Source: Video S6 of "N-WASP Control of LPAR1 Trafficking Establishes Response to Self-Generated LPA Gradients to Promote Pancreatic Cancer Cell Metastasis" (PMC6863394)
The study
The authors use mouse pancreatic ductal adenocarcinoma cells with and without N-WASP, a protein that promotes branched actin assembly, to study migration, lysophosphatidic acid (LPA) receptor signalling and invasion.

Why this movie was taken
It follows RhoA activity in single cells around serum addition; serum contains LPA. Cells were serum-starved first. Left panel, "15G (GFP)": N-WASP-deleted tumour cells expressing GFP. Right panel, "15N (Rescue)": the same line re-expressing N-WASP as GFP-N-WASP. Cells carry a Raichu RhoA FRET biosensor. Colour shows the fluorescence lifetime of its donor, mTurquoise2 (bar 1.6, blue, to above 3.2, red; presumably ns). Shorter lifetime (towards blue) means more FRET, so more RhoA activity. The grey underlay is not explained. "+ Serum" marks frames after addition. Imaged at 60x; methods give 30 s intervals for 5 min, then 1 min intervals for 30 min. Which part these 21 frames cover is not stated; no clock or scale bar is visible in the frames seen.

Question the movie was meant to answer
Does the donor lifetime change after serum is added, when and for how long, and do the two cell lines differ?

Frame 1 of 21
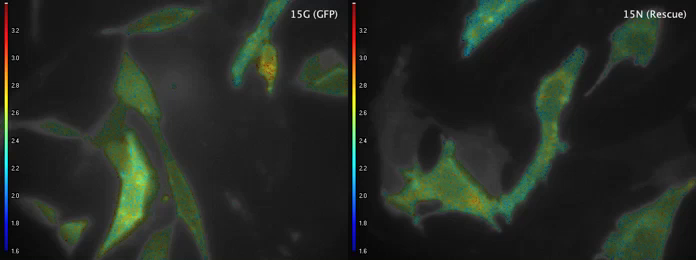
These pancreatic tumour cells carry a Raichu sensor that reads RhoA's switch: when exchange factors (GEFs) load its RhoA with GTP, it folds onto a neighbouring binding domain, FRET rises and the mTurquoise2 lifetime shortens. The lifetime therefore reports the balance between GEFs and the GAPs that switch RhoA off. In many cells, LPA receptors act through Gα12/13 to engage RhoGEFs, and active RhoA drives ROCK, myosin contraction and formin-built actin. N-WASP instead promotes Arp2/3-branched actin, which also helps membrane trafficking, so its loss could plausibly alter how receptors signal or recycle. Serum will test whether RhoA responds, and for how long, with and without N-WASP.

No serum label is present, so these are probably starved cells at baseline. In both lines most sensor-positive cells sit at intermediate lifetimes, roughly 2.4–2.55, suggesting modest rather than absent RhoA activity. Cells differ: one small N-WASP-null cell averages about 2.65, with parts near 2.8, implying lower activity, while its elongated neighbour and one rescue cell at the upper edge read nearer 2.4. The null cells are mostly spindle-shaped with thin tails; two connected rescue cells have more irregular, spiky edges. With so few cells, this spread means each cell is best compared with its own baseline.

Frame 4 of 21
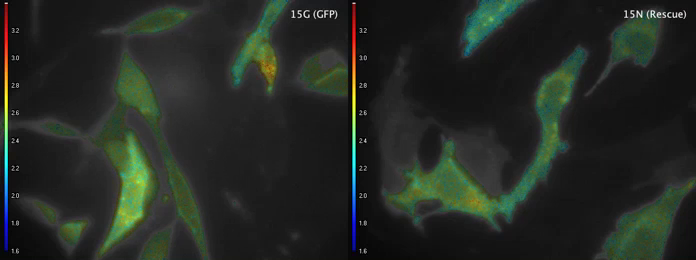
RhoA activity holds steady in both lines, as expected if GEF loading and GAP-driven switch-off are balanced in the starved cells; no serum label has appeared yet. Each cell keeps its own lifetime, with no shift beyond frame-to-frame flicker of about 0.01. The small N-WASP-null cell stays near 2.65, its elongated neighbour stays clearly shorter at about 2.45, and the rescue cell at the upper edge remains among the shortest, near 2.4. These differences therefore look like lasting properties of individual cells rather than brief pulses of RhoA activity, though sensor level or GFP bleed-through could contribute.

The elongated null cell also keeps a shorter lifetime at its tip than in its body, about 2.40 against 2.49. That could mean locally higher RhoA activity, but dim, thin regions give less reliable lifetimes. Cell outlines barely move in either line, so no contraction or new protrusion is evident. This quiet baseline should make a sustained response to serum easier to recognise.

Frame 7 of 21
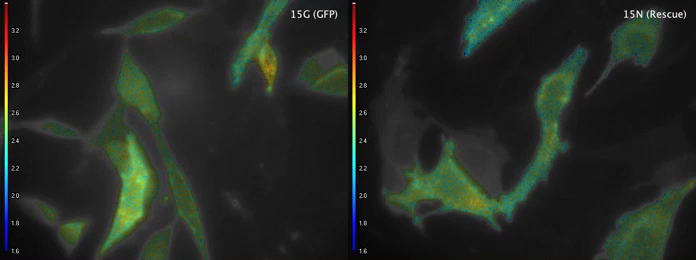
RhoA activity still sits at its starved set point in both lines. No serum label has appeared, and no cell's lifetime drifts beyond frame-to-frame flicker. The small N-WASP-null cell remains near 2.65, and the rescue cell at the upper edge remains near 2.4. Cell edges and tails also hold their positions, so there is no sign of a contractile burst or new protrusion.

Differences within cells persist too. The elongated null cell's tip stays shorter in lifetime than its body, and the spread rescue cell keeps a longer-lifetime patch, about 2.58, beside its shorter-lifetime junction with its neighbour, about 2.43. This persistence argues against random noise, though not against a steady bias from thickness or background. If real, the pattern probably reflects GEFs and GAPs held in different places, because a freely diffusing sensor would tend to even out. The stable baseline also gives no sign that imaging alone is shifting the readout.

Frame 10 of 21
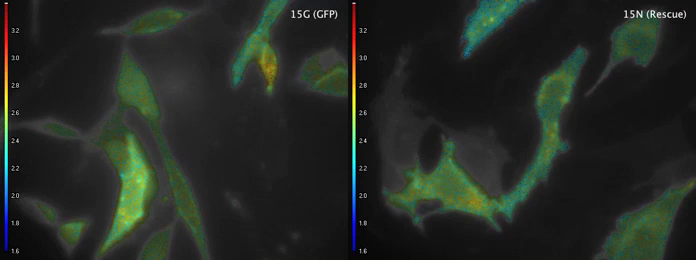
RhoA in both lines stays at its starved set point, and still no serum label has appeared. The small N-WASP-null cell remains the longest-lifetime cell at about 2.65, with no change beyond its flicker, its elongated neighbour stays clearly shorter, and the rescue cell at the upper edge remains near 2.4. Tails, spiky edges and the contact between the two rescue cells also hold their shape, so nothing suggests a change in contractility.

A flat readout need not mean idle RhoA: GEFs and GAPs are probably still cycling it at matched rates, which this sensor cannot distinguish from slow turnover. The spread among cells within each line is as large as any difference between lines, so this baseline offers no clear evidence that N-WASP sets resting RhoA activity. Any N-WASP effect would have to be judged from how each cell responds to serum.

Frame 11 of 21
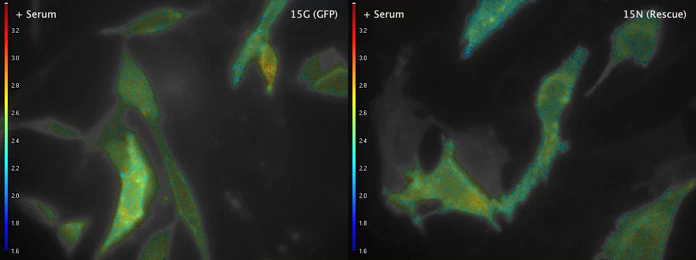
The serum label has appeared, but RhoA activity has not visibly left its starved set point in either line. The small N-WASP-null cell still reads near 2.65, the brightest null cell keeps its intermediate lifetime near 2.5, and the connected rescue cells keep their longer-lifetime patch and shorter-lifetime junction. On average neither line moves by more than a few thousandths, well within flicker. Tails, edges and cell contacts also hold, so no contraction has begun.

This does not show that either line is unresponsive. The medium between the cells is no brighter than before, so nothing in the frame shows that serum has yet reached this field. Its LPA must still mix in and find its receptors, which then have to activate Gα12/13 and RhoGEFs before enough sensor is GTP-loaded to move the whole-cell average. In other cells this takes seconds to a few minutes, so this frame may simply be too early. Ten unlabelled frames would fit the 5 min of 30 s imaging as the baseline, though the movie does not confirm that timing.

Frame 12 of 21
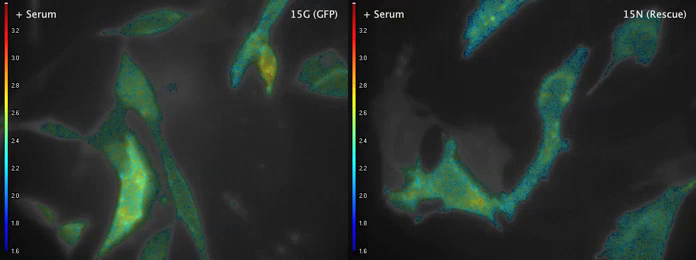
RhoA activity may now be rising in both lines: donor lifetime drops across the sensor-positive cells together, one frame after the serum label appeared and unlike the independent flicker at baseline. The fall averages about 0.10 in rescue cells and 0.08 in null cells. The connected rescue cells go from about 2.44–2.50 to 2.34–2.42, and the upper cell's thin tip falls furthest, to about 2.16. The small long-lifetime null cell also drops, from about 2.66 to 2.59, while the brightest null cell moves least, by about 0.04.

GEF loading could have begun to outpace GAPs, plausibly through LPA receptors and Gα12/13, in which case this first step does not require N-WASP. But the medium between cells brightens at the same moment, and lifetimes fall most where sensor is dim and least where it is bright, as expected if short-lived serum fluorescence mixes into the reading. A patch of out-of-focus haze in the null field now also reads about 2.2. Much of this abrupt step could therefore be serum light rather than RhoA. Cell outlines hold; any RhoA rise has not yet become visible contraction.

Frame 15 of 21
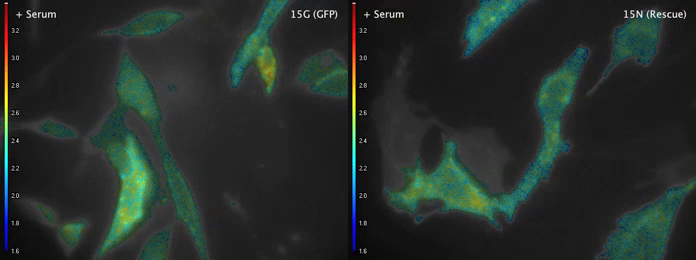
The thin N-WASP-null cell at the side begins to pull away from its neighbour: the slender link between them weakens and a gap opens by this frame as the cell's near end draws back towards its body. This is the first clear shape change after serum. In neuronal cells, switching on RhoA at the membrane retracts processes within about 70–90 s (PMC4592971), and pancreatic tumour cells given serum can retract their edges (PMC11240385), so ROCK–myosin contraction is a likely cause, though this movie does not report it.

Lifetimes stay below baseline in both lines, with no full return. Null cells go slightly further, to about 0.10 below their starved level, and the retracting cell holds near 2.38, against 2.48 before. Rescue cells ease back a little, to about 0.08–0.09 below, and the spread cell's longer-lifetime patch recovers slightly. The small null cell also stays shifted, near 2.57. If real, GEF loading and GAP switch-off have settled at a new balance, but the medium is still brighter than before serum, so persistence does not exclude a serum contribution. The rescue cells' spikes and contact barely move.

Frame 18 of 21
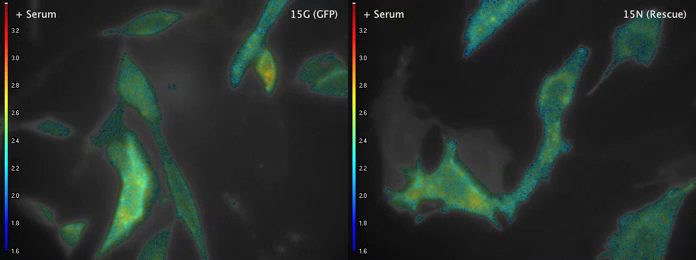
The N-WASP-null cells continue to pull in. The side cell has separated fully from its neighbour and become a shorter, plumper spindle, and the small long-lifetime cell draws its upper end down, away from the elongated cell it lay against. Their timing after serum fits RhoA–ROCK contraction, but cells also retract spontaneously. The rescue cells keep their spikes, process and contact, so retraction shows here only in a few null cells.

Lifetimes have not returned to baseline in either line. Null cells hold at about 0.10 below their starved level, including the small cell, now near 2.55. Rescue cells creep back to about 0.08 below, but the brightness of their medium also fades slightly, so a waning serum contribution could explain that.

This phase is where receptor supply could matter. Activated LPA receptors are commonly internalised, so lasting signalling can depend on recycling them to the surface. If N-WASP loss impaired recycling, the null response might fade sooner, but no such fading is evident. With a small shift, a contaminated readout and unknown elapsed time, this is weak evidence against an N-WASP effect.

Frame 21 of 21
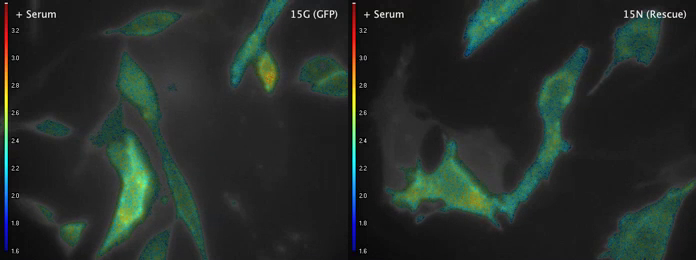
Contraction in the N-WASP-null cells remains while the lifetimes level off. The small long-lifetime cell is now about a quarter shorter than before serum and rounder, the side cell stays detached, and the raised corner of a null cell at the panel's edge has flattened. The rescue cells keep their spiky edges, process and contact. If RhoA–ROCK drives the shape changes, these null cells can still contract after serum; the rescue cells may be better anchored, but so few cells cannot show a difference between lines.

Null cells end about 0.10 below their starved lifetime, with the small cell near 2.56, so it did shift although it remains the longest. Rescue cells end about 0.07 below, having recovered roughly a quarter of their first drop. Their medium has dimmed by a similar fraction since that drop, so the recovery may be fading serum light rather than GAPs catching up. The null medium dims too while the null lifetimes do not recover, which leaves room for a small genuine, lasting rise in RhoA activity there. Background-corrected averages over many cells would be needed to separate the two.

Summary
RhoA switches on when GEFs load it with GTP and off when GAPs speed hydrolysis; the sensor reports that balance as a shorter mTurquoise2 lifetime. In the starved tumour cells the balance stayed steady through frames 1–10, each cell keeping its own level, mostly 2.4–2.55. Serum, marked from frame 11, brought no immediate change. At frame 12 lifetimes fell together in both lines, by about 0.10 in rescue cells and 0.08 in null cells. Null cells then settled about 0.10 below baseline, while rescue cells eased back to about 0.07 below by frame 21. The medium brightened at the same frame 12, and dim cells shifted most, so serum fluorescence probably accounts for part, perhaps most, of the step. Any remainder would be a modest rise in RhoA activity, plausibly through LPA receptors, Gα12/13 and RhoGEFs. Ten baseline frames would fit 5 min at 30 s, and the rest about 10 min at 1 min, but this is inferred.

Shape changed only after serum, and only in some null cells: a thin side cell detached from its neighbour at frames 14–16, and the small long-lifetime cell shortened by about a quarter by frame 21. Rescue outlines barely changed.

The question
Partly. Donor lifetime shortens after serum: not yet at frame 11, abruptly at frame 12, and still at frame 21, though minutes cannot be confirmed. Both lines shift in the same direction. The rescue drop starts slightly larger and recovers by roughly a quarter; the null drop deepens slightly and holds. This difference is about 0.03, smaller than differences between cells, and the rescue recovery parallels dimming of the medium, so I see no reliable difference between lines. Background-corrected per-cell lifetimes are needed to say how much is RhoA.

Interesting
1. The lifetime drop scales with dimness: about 0.11–0.13 in dim regions, but only 0.04 in the brightest null cell (frame 12). Haze outside the focused cells also reads about 2.2. Added short-lived serum light would do this; stronger RhoA activation at thin edges could contribute. The pattern is clear, the share due to RhoA is not. Test with a FRET-dead sensor, or LPA in clear medium.

2. N-WASP-null cells retract after serum (frames 14–21), as the side cell detaches and the small cell shortens and rounds. RhoA–ROCK contraction is a likely cause, since membrane RhoA activation retracts processes in other cells (PMC4592971); spontaneous retraction or poor health is possible. The shape changes are sure, their link to serum is not. Test with ROCK inhibition, vehicle controls and a viability dye.

3. The spread rescue cell keeps a longer-lifetime patch near its junction before and after serum, about 0.15–0.2 above the junction itself. GAPs might hold RhoA low there, or thickness might bias the reading. The persistence is sure, the meaning is not. Test with confocal lifetime imaging, a FRET-dead sensor and GAP depletion.

